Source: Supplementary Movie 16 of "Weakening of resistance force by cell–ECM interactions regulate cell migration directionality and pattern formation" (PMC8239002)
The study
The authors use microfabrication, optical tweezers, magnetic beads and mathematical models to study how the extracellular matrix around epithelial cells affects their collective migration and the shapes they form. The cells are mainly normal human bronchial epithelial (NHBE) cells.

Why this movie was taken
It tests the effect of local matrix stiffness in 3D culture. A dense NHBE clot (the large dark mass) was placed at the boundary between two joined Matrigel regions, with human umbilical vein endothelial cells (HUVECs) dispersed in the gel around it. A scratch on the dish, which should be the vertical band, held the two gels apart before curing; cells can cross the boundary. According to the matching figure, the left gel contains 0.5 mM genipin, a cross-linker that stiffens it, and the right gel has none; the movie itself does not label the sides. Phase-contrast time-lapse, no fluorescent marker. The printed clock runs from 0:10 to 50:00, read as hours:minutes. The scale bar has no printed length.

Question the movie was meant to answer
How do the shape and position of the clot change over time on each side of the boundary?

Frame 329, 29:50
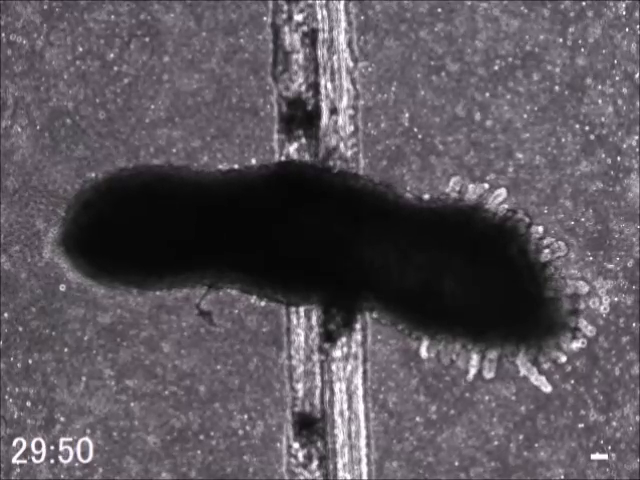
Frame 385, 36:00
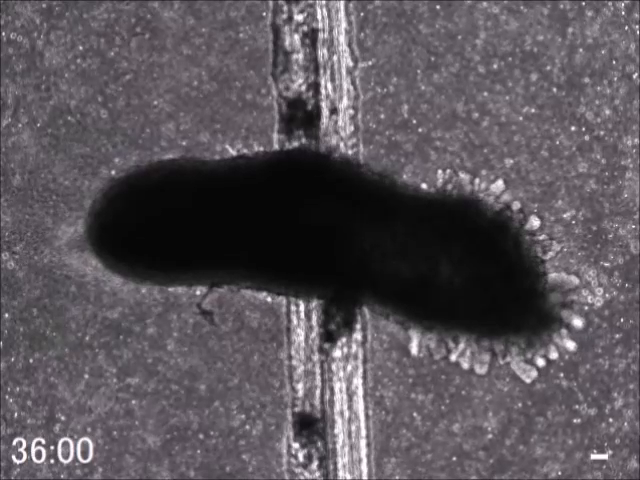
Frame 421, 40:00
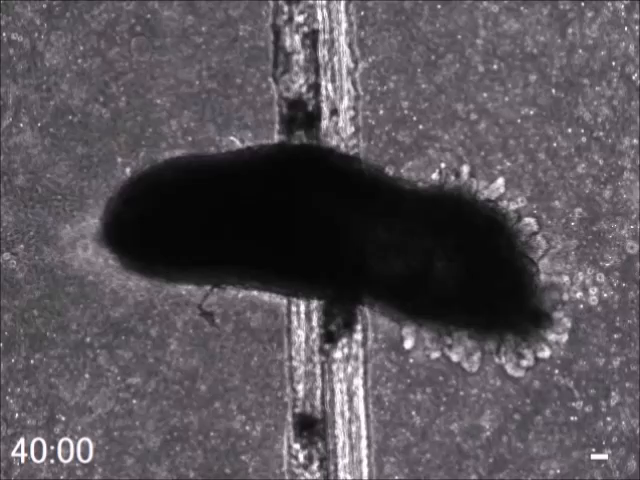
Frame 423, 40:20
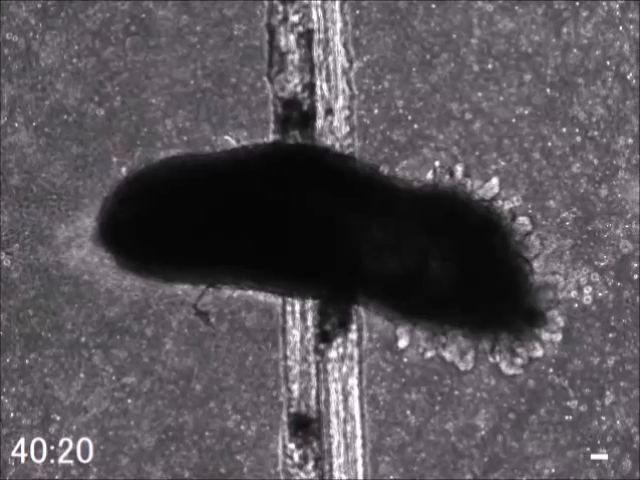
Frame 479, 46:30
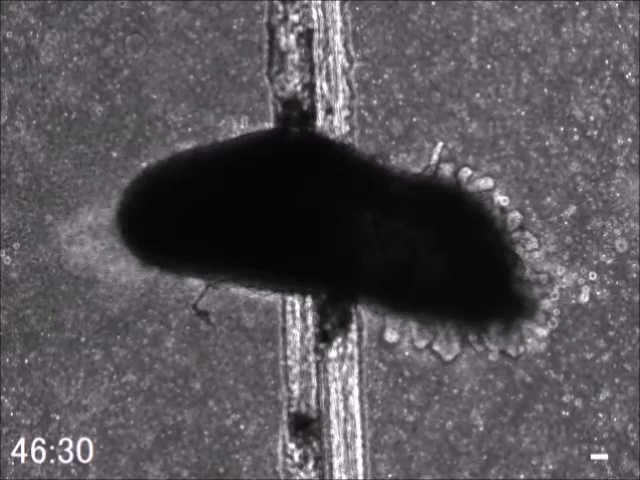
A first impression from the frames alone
A bright grainy wake forms only behind the smooth retracting cap. Seen: a pale fuzzy zone appears next to the cap around 28:40-29:50 and lengthens into a wedge as the cap withdraws; late on, its grains stay nearly still while only its inner edge follows the cap. No equally discrete wedge forms off the budding lobe. Inference: the tissue first drags adherent matrix, then slips and leaves a footprint, which could be densified or deposited matrix, cell remnants, or a fluid-filled cavity whose optics look grainy. The change from dragging to slipping would mark adhesive failure at the stiffer interface.

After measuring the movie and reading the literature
Shrinking cell mass leaves a still, bright footprint
In one clump of airway cells, the smooth end pulled back and left a bright grainy patch that then stayed in place, while no such patch formed at the budding end; what the patch is made of, and whether gel stiffness caused it, was not tested.

Two limits come first. What the wake is made of, and whether gel stiffness causes it, cannot be tested with this one clot and no matched control. And the simplest mechanical account, that tissue outrunning its gel leaves a wake, came out against: the left flanks outran their gel in 24 of 24 early measurements, and the right lobe in most intervals after 34 h, with no wake at either place.

A dense clot of bronchial cells straddles two gels; by the figure, the left one contains genipin. The left end rounds up and withdraws, and the right end buds. The first reader saw a bright grainy wake behind the left cap.

The wake is there. After correction for a stage jump, its outer edge holds still from 40 to 49 h while the cap travels a further 30 pixels, and its area nearly doubles. Kymographs show standing grains. Two axis points uncovered after about 33 h stay 1.3-1.4 times as bright as far gel; points uncovered earlier or off axis faded. The thin rim at 28-30 h moves with the cap and is not yet the wake. The outer edge also stepped outward by about 11 pixels between 38.5 and 40 h, with some brightening in place, so live cells or an optical change are not excluded.

The cap outran the grains just ahead of it in 12 of 12 intervals. Their following faded from 26-56% of cap speed to 0-18%, though late windows sample the wake itself. On the right, gel kept up with the tip in 10 of 11 intervals up to 32 h, helped by bulk drift of that gel. This fits weakening grip, but shows no sharp switch from dragging to slipping, and a stiffer gel would move less anyway.

The wake's texture flickers more than left gel in 4 of 4 patches but keeps its pattern. Residue or trapped cells fit best; compression noise may contribute.

The paper does not discuss the wake in the passages read. Fig. 7c shows a similar crescent in 1 of 2 genipin clots, at 0.50 mM, so the joined boundary may not be needed. The authors stain fibronectin footprints and tunnels of these cells elsewhere, and Movie 17 shows a leader cell's tunnel. The nearest other paper opened links gel displacement to protruding regions.

Verdict: a real, small observation in one clot, most likely a large version of the footprint these authors already describe.

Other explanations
1. Densified gel dragged then released (15%). For: grains followed at 26-56% of cap speed in 7 of 7 early intervals. Against: the wedge lies on ground formerly under tissue; texture less stable than gel in 4 of 4 patches.
2. Live cells in the wedge (15%). For: ring-like grains, flicker, the outward step at 38.5-40 h. Against: no further outward advance from 40 to 49 h; texture steadier than buds, but buds also translate.
3. Optical halo, focus or a tilted cap edge (10%). For: in-place brightening near 37.5 h could be optical; the rim before ~33 h moves with the cap. Against: from 40 h the outer edge does not follow the cap.
4. Clear fluid beside genipin-darkened gel (5% alone). Against: no colour shift, though images are nearly grey.
5. Stage jump: corrected; most brightening precedes it.

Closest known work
Nearest: PMC8239002 (source, opened): NHBE cells leave fibronectin footprints and tunnels. Same: a mark persists where cells left. Left as new: a bulk, stationary patch at the retreating end of one dense clot in gel said to contain genipin; the Fig. 7c crescent is undescribed.
PMC13768457 (opened by passages): MDA-MB-231 spheroids pull matrix landmarks inward, earlier where protrusions appear; other regions stay static at first. Same: gel displacement on the protrusive side. Differs: no retracting end or wake in passages read.
PMC12859480 (opened by passages): matrix detachment as an imaging artefact; not this.
PMC3002372 (keyword read): no match.
PMC7192581 (title and abstract opening only): contractile spheroids deform collagen; not opened.

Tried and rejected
Stage drift: measured and removed. Moving halo: rejected only for 40-49 h. Speed mismatch as sufficient cause: rejected by the left flanks (24 of 24) and the late right lobe. Colour: no difference; grain size: inconclusive. My first tip tracker failed and was replaced; scripts in checks stopped part-way and were rerun. Searches found no description of this wake. My first version said gel on the right matched the tip without noting that it lagged after 34 h, and gave the flank range too narrowly; both are corrected.

